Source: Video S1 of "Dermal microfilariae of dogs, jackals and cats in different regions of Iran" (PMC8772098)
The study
The authors take small skin biopsies from shelter and privately owned dogs in seven provinces of Iran, and from a few road-killed jackals and cats, and look for filarial nematodes whose microfilariae (first-stage larvae) live in the skin rather than the blood. They use microscopy, then PCR and sequencing of the cox1 gene.

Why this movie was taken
It illustrates the microscopic examination of a skin sediment. Biopsies (about 0.5 cm a side, from between the shoulder blades) were soaked in 1 ml of 0.9% saline at room temperature for 10 h or overnight, and a drop of the sediment was viewed on a slide under a light microscope. The caption names the worm as a Cercopithifilaria bainae microfilaria and gives ×400 magnification; it does not name the host animal. Single bright-field view; no fluorescent marker is used, and Giemsa stain is described only for fixed permanent mounts. Frame interval and duration are not stated, and there is no clock or scale bar.

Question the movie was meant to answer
What does a microfilaria in a fresh skin sediment look like, and does it move, and if so how?

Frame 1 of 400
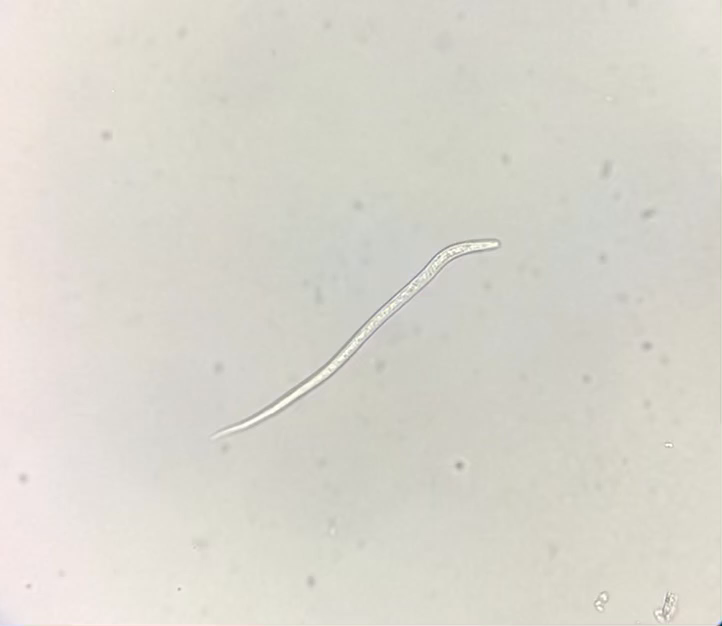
The animal is a first-stage larva of *Cercopithifilaria bainae*, a filarial nematode whose adults live in dogs. From other work, its microfilariae wait in the dermis until a feeding tick, mainly *Rhipicephalus sanguineus*, takes them up, and they develop to the infective stage inside the tick. The larva is a small pressurised tube: a flexible cuticle, a thin hypodermis, and longitudinal body-wall muscle with no circular muscle. Such a body can bend when muscle shortens on one side and relaxes on the other, with internal pressure and the elastic cuticle restoring its shape. A microfilaria has no working gut yet, so movement depends largely on stored or absorbed nutrients. The movie asks whether a larva that left the skin during hours in saline can still drive this machinery.

Here the larva lies nearly extended in a shallow S, with its sharpest bend just behind the blunt end, which is probably the head; the opposite end tapers to a fine tail. Its outline is smooth and its width even, with no visible collapse or rupture. Granular contents, probably the packed nuclei of its body column, fill much of the trunk, unstained and seen only by refraction. The posture fits a live, turgid worm, but one still frame cannot show that it is moving.

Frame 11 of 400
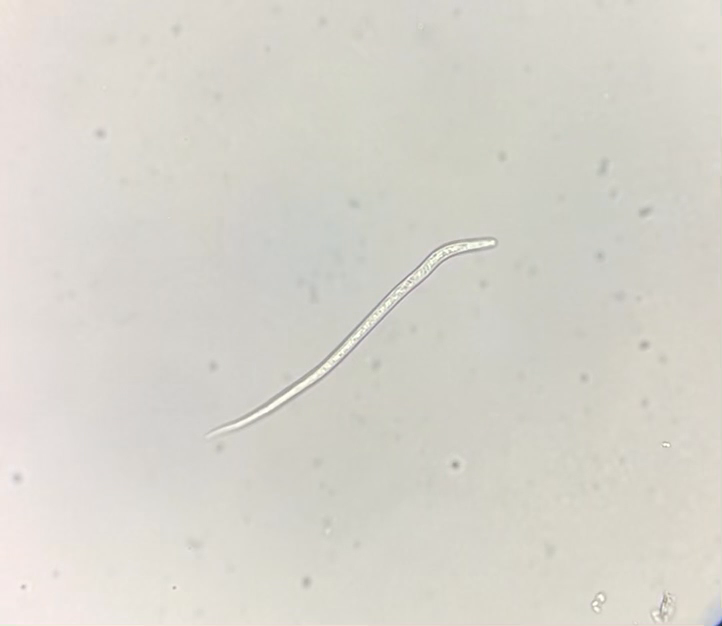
The larva holds its posture over these ten frames, with no clear swimming stroke. Both its head and tail tips shift by about as much as the debris around them, so the whole field moved slightly and the worm made no measurable progress through the saline.

The one possible active change is behind the head, where the bend looks slightly farther back and the short front segment a little straighter. If real, it would fit body-wall muscle shortening on one side a little farther along the trunk, the start of a wave passing tailward, but the difference is close to the limit of what can be resolved. Passive stiffness of the pressurised tube could hold the rest of this S-shape equally well, so stillness here says nothing against the worm being alive. The interval is probably brief, though the frame rate is not given, and it could fall within a pause or a slow phase of bending.

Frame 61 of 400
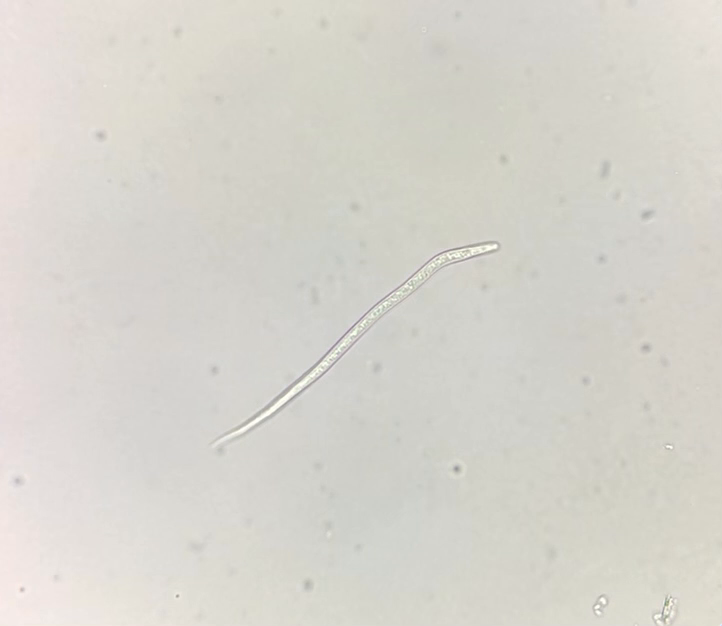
The larva is now bending along its trunk, first slightly one way and then the other, probably as body-wall muscle shortens first on one side and then on the opposite side. This is the first good evidence here that it is alive. Between about frames 22 and 31 the head and tail swing a little outward, away from the hollow of the neck bend, while the mid-trunk moves the opposite way. This reverses from about frame 34: by frames 48 to 50 both ends have swung back past their starting positions, the head farther than the tail, and the once nearly straight mid-trunk has taken on a shallow bend. The head then returns close to where it began, while the tail keeps its inward shift. The bend behind the head opens slightly over the interval. Uniform drift would not reshape the body this way; a local current remains possible, but the debris shows no matching flow.

These bends appear and relax largely in place, so the tailward wave suggested earlier is not supported yet. The worm makes no clear headway: weak, slow curvature without a travelling wave would give little thrust in saline. Cooling to room temperature, hours without host nutrients or simply a resting phase could each explain this sluggishness, and the movie cannot separate them.

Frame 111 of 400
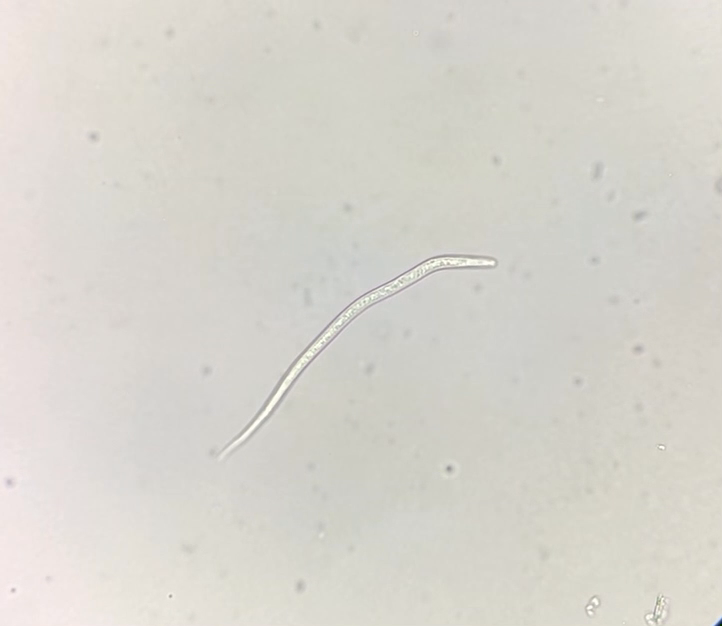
The larva is bending more strongly, probably because muscle along one side of the middle and rear trunk is shortening while the opposite side lengthens. Change is slight until about frame 94, then quickens, with one abrupt step of the head, mid-trunk and tail near frames 101 to 102, and by frame 111 the shallow S has become an arch. Allowing for the drift of the whole field, the head and tail have moved one way and the mid-trunk the other. A body bending itself in still fluid should do this, since its internal forces cancel, so a current is now a less likely explanation.

The neck bend persists while same-side curvature appears in the mid-trunk, and the opposite curve is confined closer to the tail. This revives the idea of contraction spreading tailward, though the lasting neck bend means it is not yet a clean travelling wave. The larva makes no clear headway, so the bending mainly reshapes its body without much propulsion.

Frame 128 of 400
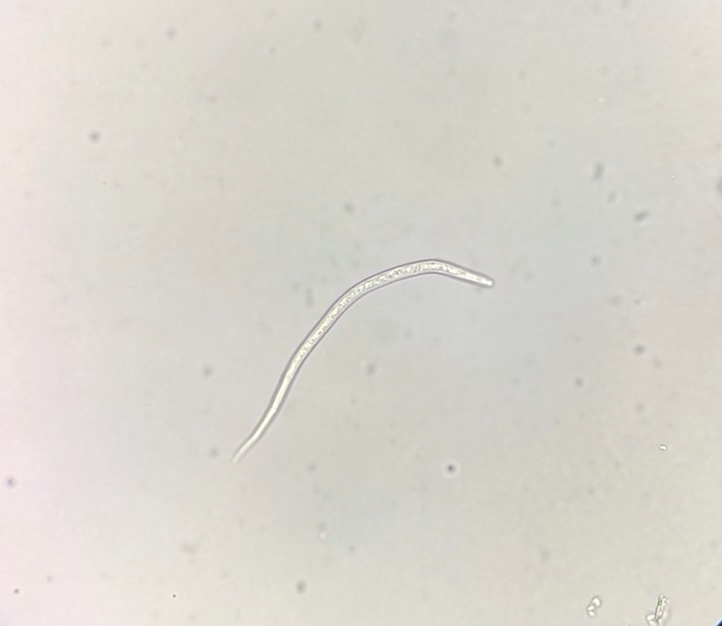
The larva is deepening its arch, probably because muscle along the inner side of the curve keeps shortening while the outer side is stretched. The mid-trunk bend roughly doubles, whereas the neck bend changes little, and the nearly straight stretch between them rounds into one continuous curve. Contraction therefore seems to be coordinated over the front two-thirds of the body. The head and tail swing toward the inside of the arch and draw closer together as the mid-trunk moves slightly outward, while the debris barely shifts.

The shape changes steadily rather than as a twitch, which suggests sustained muscle shortening working against the stiff cuticle and the drag of the saline. The tail keeps its opposite curve, so muscle there is either acting on the other side or being held passively. The mid-trunk bend grows almost in place, which weakens the case for a travelling wave. The larva again flexes vigorously enough to show it is alive, but without clear headway.

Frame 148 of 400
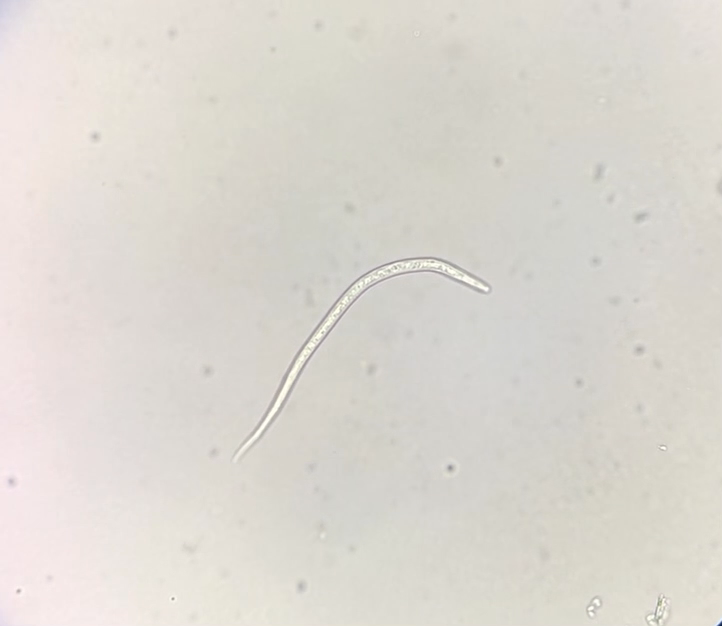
The larva curls more tightly and then suddenly lets go of a bend in its rear trunk. Until frame 147 inner-side muscle probably keeps shortening along much of the body: the head swings a little farther inward, mostly by about frame 141, and the rear trunk slowly bends the same way, to about 14 degrees. Between frames 147 and 148 this rear bend drops to about 4 degrees in a single step. Both ends jump outward and the mid-trunk jumps inward while the neck bend does not change, so only the rear let go and the ends were carried along. The debris does not jump, which makes missing frames an unlikely explanation.

Abrupt relaxation on the inner side, a twitch on the outer side or a stuck stretch slipping along the glass could each do this. Fast switching is plausible for nematode muscle; in *C. elegans* it takes about 0.1 s (PMC8560089). Mid-trunk curvature stops growing near frame 131 while the stretch ahead and the neck keep rounding, so bending shifts headward if anything, not tailward. The larva makes no clear headway.

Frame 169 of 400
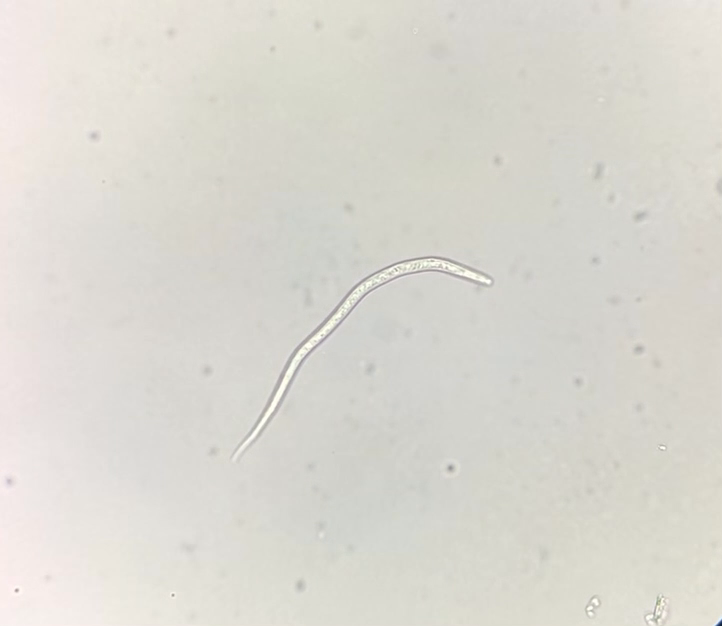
The larva breaks its single broad arch into shorter bends as it rebuilds the rear bend it has just lost, probably because separate stretches of body-wall muscle are active at different times. The neck bend tightens slightly until about frame 155 and then opens again, and the head ends slightly farther outward. About two-thirds of the way from head to tail, the rear bend grows again smoothly, from about 4 to 14 degrees, back to its size before the sudden release. The trunk just ahead of it flattens, with its curvature roughly halving. Renewed local shortening on the inner side of the rear bend, with relaxation or opposing contraction just ahead, would explain this.

The front bend stays near its position as the rear one regrows, so this is still not a clean tailward wave. Cuticle recoil could open the front, but is less likely to rebuild a bend. Passive buckling of a rear trunk held against the glass could, though the smooth, even outline shows no collapse. The tail tip barely moves and the larva gains no clear headway.

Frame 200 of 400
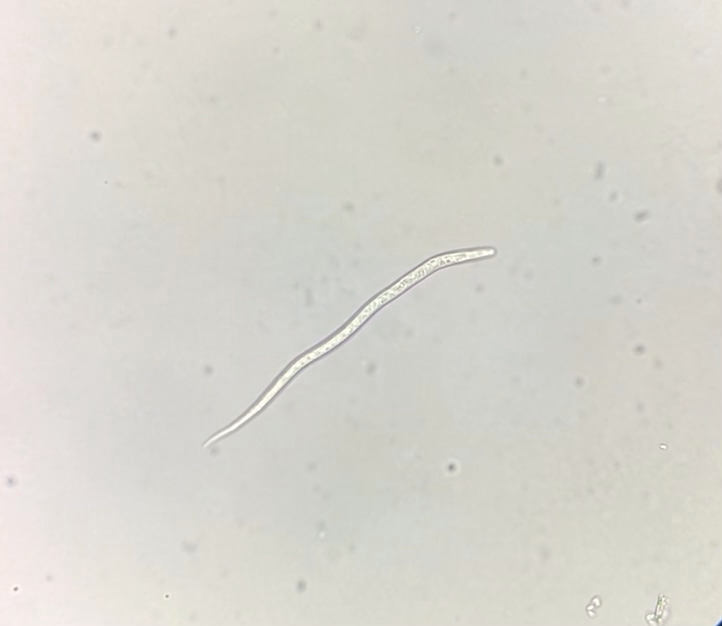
The larva uncurls, at first slowly and then in one sudden jerk, probably because inner-side muscle eases along the arch and then lets go abruptly in the rear trunk. Until frame 183 both ends drift outward and the front and middle flatten, while the rear bend sharpens further, to about 19 degrees. In frame 184 the larva appears in two positions at once against undisturbed debris, and by frame 185 the rear bend has fallen to about 3 degrees. The head and especially the tail have jumped outward and the mid-trunk inward. This repeats, on a larger scale, the release of frame 148: slow loading of the same bend, then a drop within about one frame. An abrupt muscle switch or a stuck stretch slipping along the glass could cause it.

The rear bend then regrows to about 9 degrees, and a small step inward of both ends near frame 196 interrupts the uncurling. The opposite curve near the tail eases with the jerk and partly returns.

The larva is back to a shallow S, but with a rear bend that its starting posture lacked. It has completed a flex and made no clear headway, as expected when bends form and relax mostly in place in thick drag at this small scale.

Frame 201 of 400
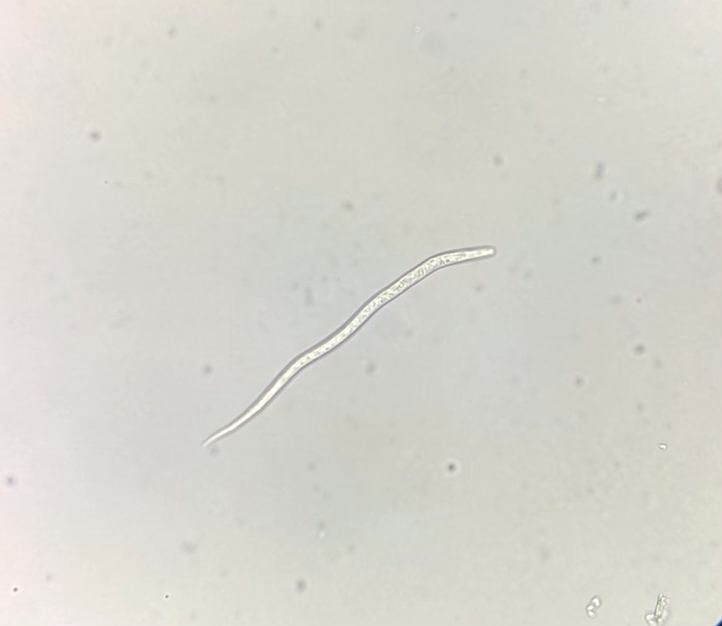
The larva does not visibly change over this single frame. It keeps the shallow S it had just regained, with the neck bend, the rear bend and the opposite curve near the tail all in place. At most the tail tip edges farther outward, but by too little to count as a movement.

One frame is long enough to catch a sudden jerk, as the releases of the rear bend near frames 148 and 184 showed, so none happened here. It is too short to tell whether the body-wall muscle has paused or is still changing slowly. The bends that remain could be held by low, sustained muscle tone or by the resting shape of the pressurised cuticle, which this step cannot separate.

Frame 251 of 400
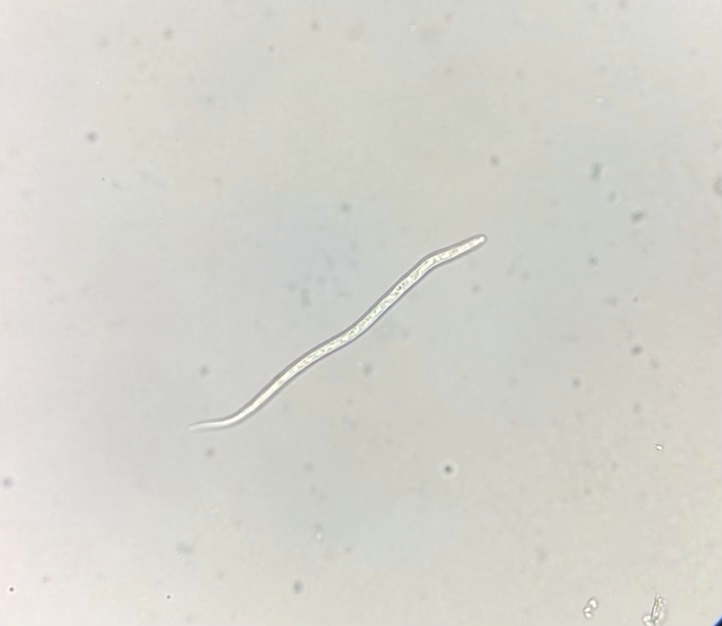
The larva loads and suddenly releases its rear bend twice more, then bends the opposite way, probably because activity shifts from the old arch's inner-side muscle to the outer side, especially in the tail. Both ends step inward near frame 205, and the rear bend sharpens to about 20 degrees by frame 216. At frame 217 it drops to about 6 degrees in one step and both ends jump outward. It rebuilds to about 15 degrees by frame 232 and drops again at frame 233, with the tail jumping most. The repeated slow loading and fast release at one place suggests a threshold, either in muscle control or in the grip of the rear trunk on the glass.

From about frame 237 head and tail swing outward together while the mid-trunk moves the other way and takes on a gentle reverse curve. The tail makes its fastest move between frames 247 and 249, and the larva then nearly stops. The tail bend more than doubles over the interval, so outer-side muscle is probably shortening there. The neck bend opens only slightly.

The final swing looks like a standing flex more than a travelling wave, and it brings no clear headway. Flexing to both sides suggests muscle on each side still works.

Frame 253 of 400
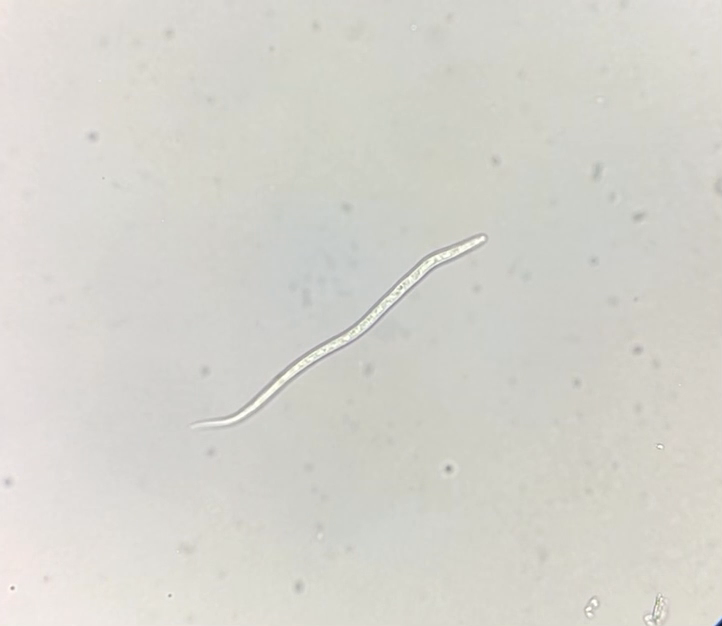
The larva keeps the posture it had just reached, with the slightly opened neck bend, the gentle reverse curve in the mid-trunk and the strong tail bend all in place. The head, trunk and tail shift by about as much as the debris, so this is mostly drift of the whole field, and any remaining outward swing of the ends is too small to separate from it.

The tail bend does not visibly spring back when the sweep stops showing, so muscle on that side is probably still holding tension, although recoil through viscous saline could also be too slow to see over two frames. The interval is too short to tell whether the stroke has reached its limit or is only slowing. It adds no sign of a travelling wave or of headway.

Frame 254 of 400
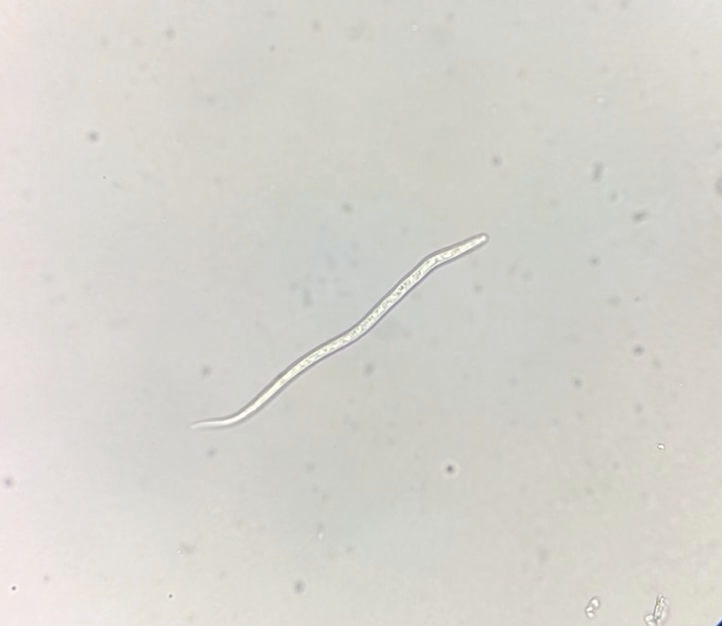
The larva does not visibly change over this single frame. It keeps the slightly opened neck bend, the gentle reverse curve in the mid-trunk and the strong tail bend, and its tail tip stays in place relative to the nearby debris. The slight change in background tint is a camera or lighting effect and says nothing about the worm.

The tail bend has now stayed put since the outward sweep stopped showing, which fits muscle on that side still holding tension. One more frame is too little to rule out slow recoil, or to tell whether the flex has reached its limit.

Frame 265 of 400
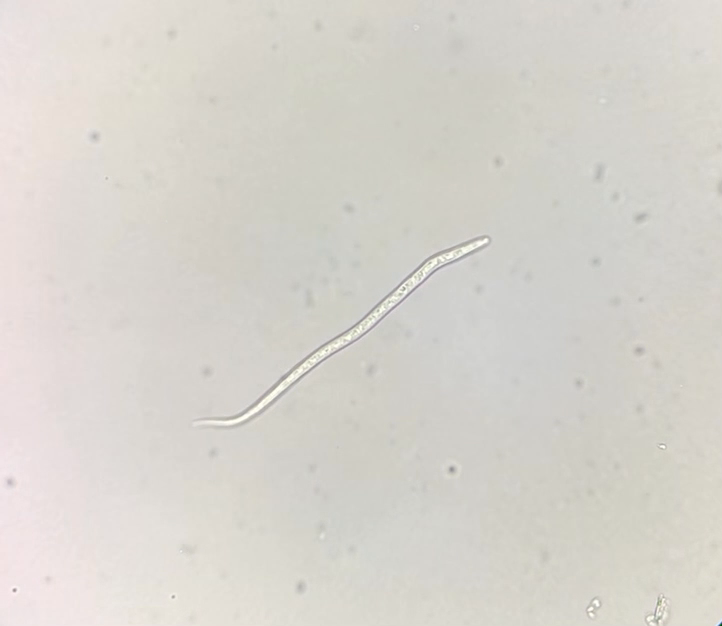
The larva lets its mid-trunk straighten while keeping, and probably slightly deepening, the tail bend, so the front and middle muscle seems to be easing as the tail stays active. The gentle reverse curve in the mid-trunk softens gradually, mostly after about frame 259, and the rear bend behind it flattens too. The neck bend barely changes. Against the drift of the debris, the tail tip creeps a little farther outward while the head shifts very slightly inward, so the outward stroke of both ends together has probably given way to separate regional changes.

Recoil of the pressurised cuticle could straighten the trunk without opposing muscle. It would not be expected to keep the tail curled, which strengthens the idea of sustained muscle tension there, unless the tail's resting shape is itself curved. The changes are small and slow, with no travelling wave or clear headway.

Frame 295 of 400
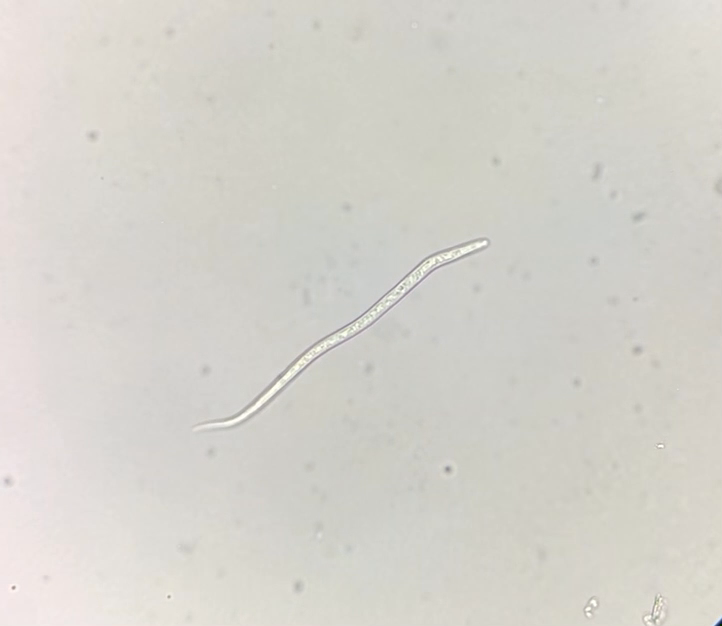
The larva tightens its outward tail curl, then drops much of it in one quick movement, probably because outer-side muscle in the tail lets go. Both ends edge farther outward by about frame 275, the tail more than the head, and the tail bend reaches its tightest, close to 48 degrees, around frames 281 to 284. It eases slightly and then, between frames 286 and 287, opens to near 30 degrees. The tail swings back past its earlier position, while the head dips only slightly inward and the debris stays nearly fixed. The rear bend is almost flat at that moment, so this release belongs to the tail itself, unlike the earlier jerks.

The opening shows that the strong tail curl was not a fixed resting shape, which supports the earlier idea of muscle tension there. Recoil alone could open it. Afterwards the rear bend and the gentle reverse curve ahead of it, both nearly flat, deepen again, suggesting renewed local shortening. The neck bend barely changes, so these stretches are probably controlled partly separately. The bends form near their old positions, without a clear travelling wave or headway.

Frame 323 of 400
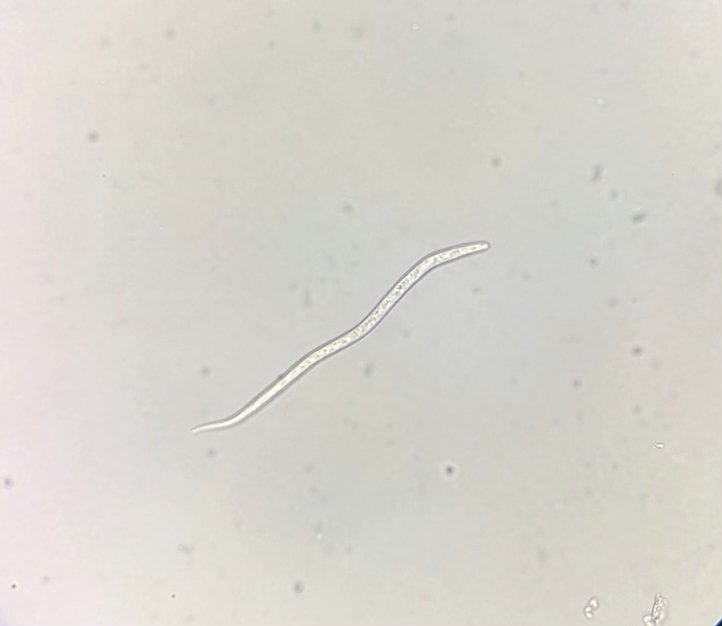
The larva bends its mid-trunk more strongly into the reverse curve, probably because outer-side muscle shortens there while inner-side muscle stays active in the bends ahead and behind. The change is mostly complete by frame 304, with its fastest step near frame 303, when head and tail both swing outward around the sharpening middle while the debris stays nearly fixed, the balanced reshaping seen before.

The reverse curve then holds while the rear bend loads again, to about 11 degrees by frame 315, and the tail swings back inward. Across frames 315 and 316 the rear bend drops to about 2 degrees and the tail jumps outward, with the head moving little: the same slow loading and sudden release seen earlier, on a smaller scale. This means the tail's quick outward move was probably imposed by the rear trunk, not by the tail's own muscle. The tail is inward again by frame 323, as the rear bend starts to rebuild and the head returns gradually. The neck bend rounds steadily by about 10 degrees.

Alternating bends now divide the trunk, which fits separate regional activation better than recoil toward a straight body. The reverse curve strengthens nearly in place, so there is still no clear travelling wave or headway.

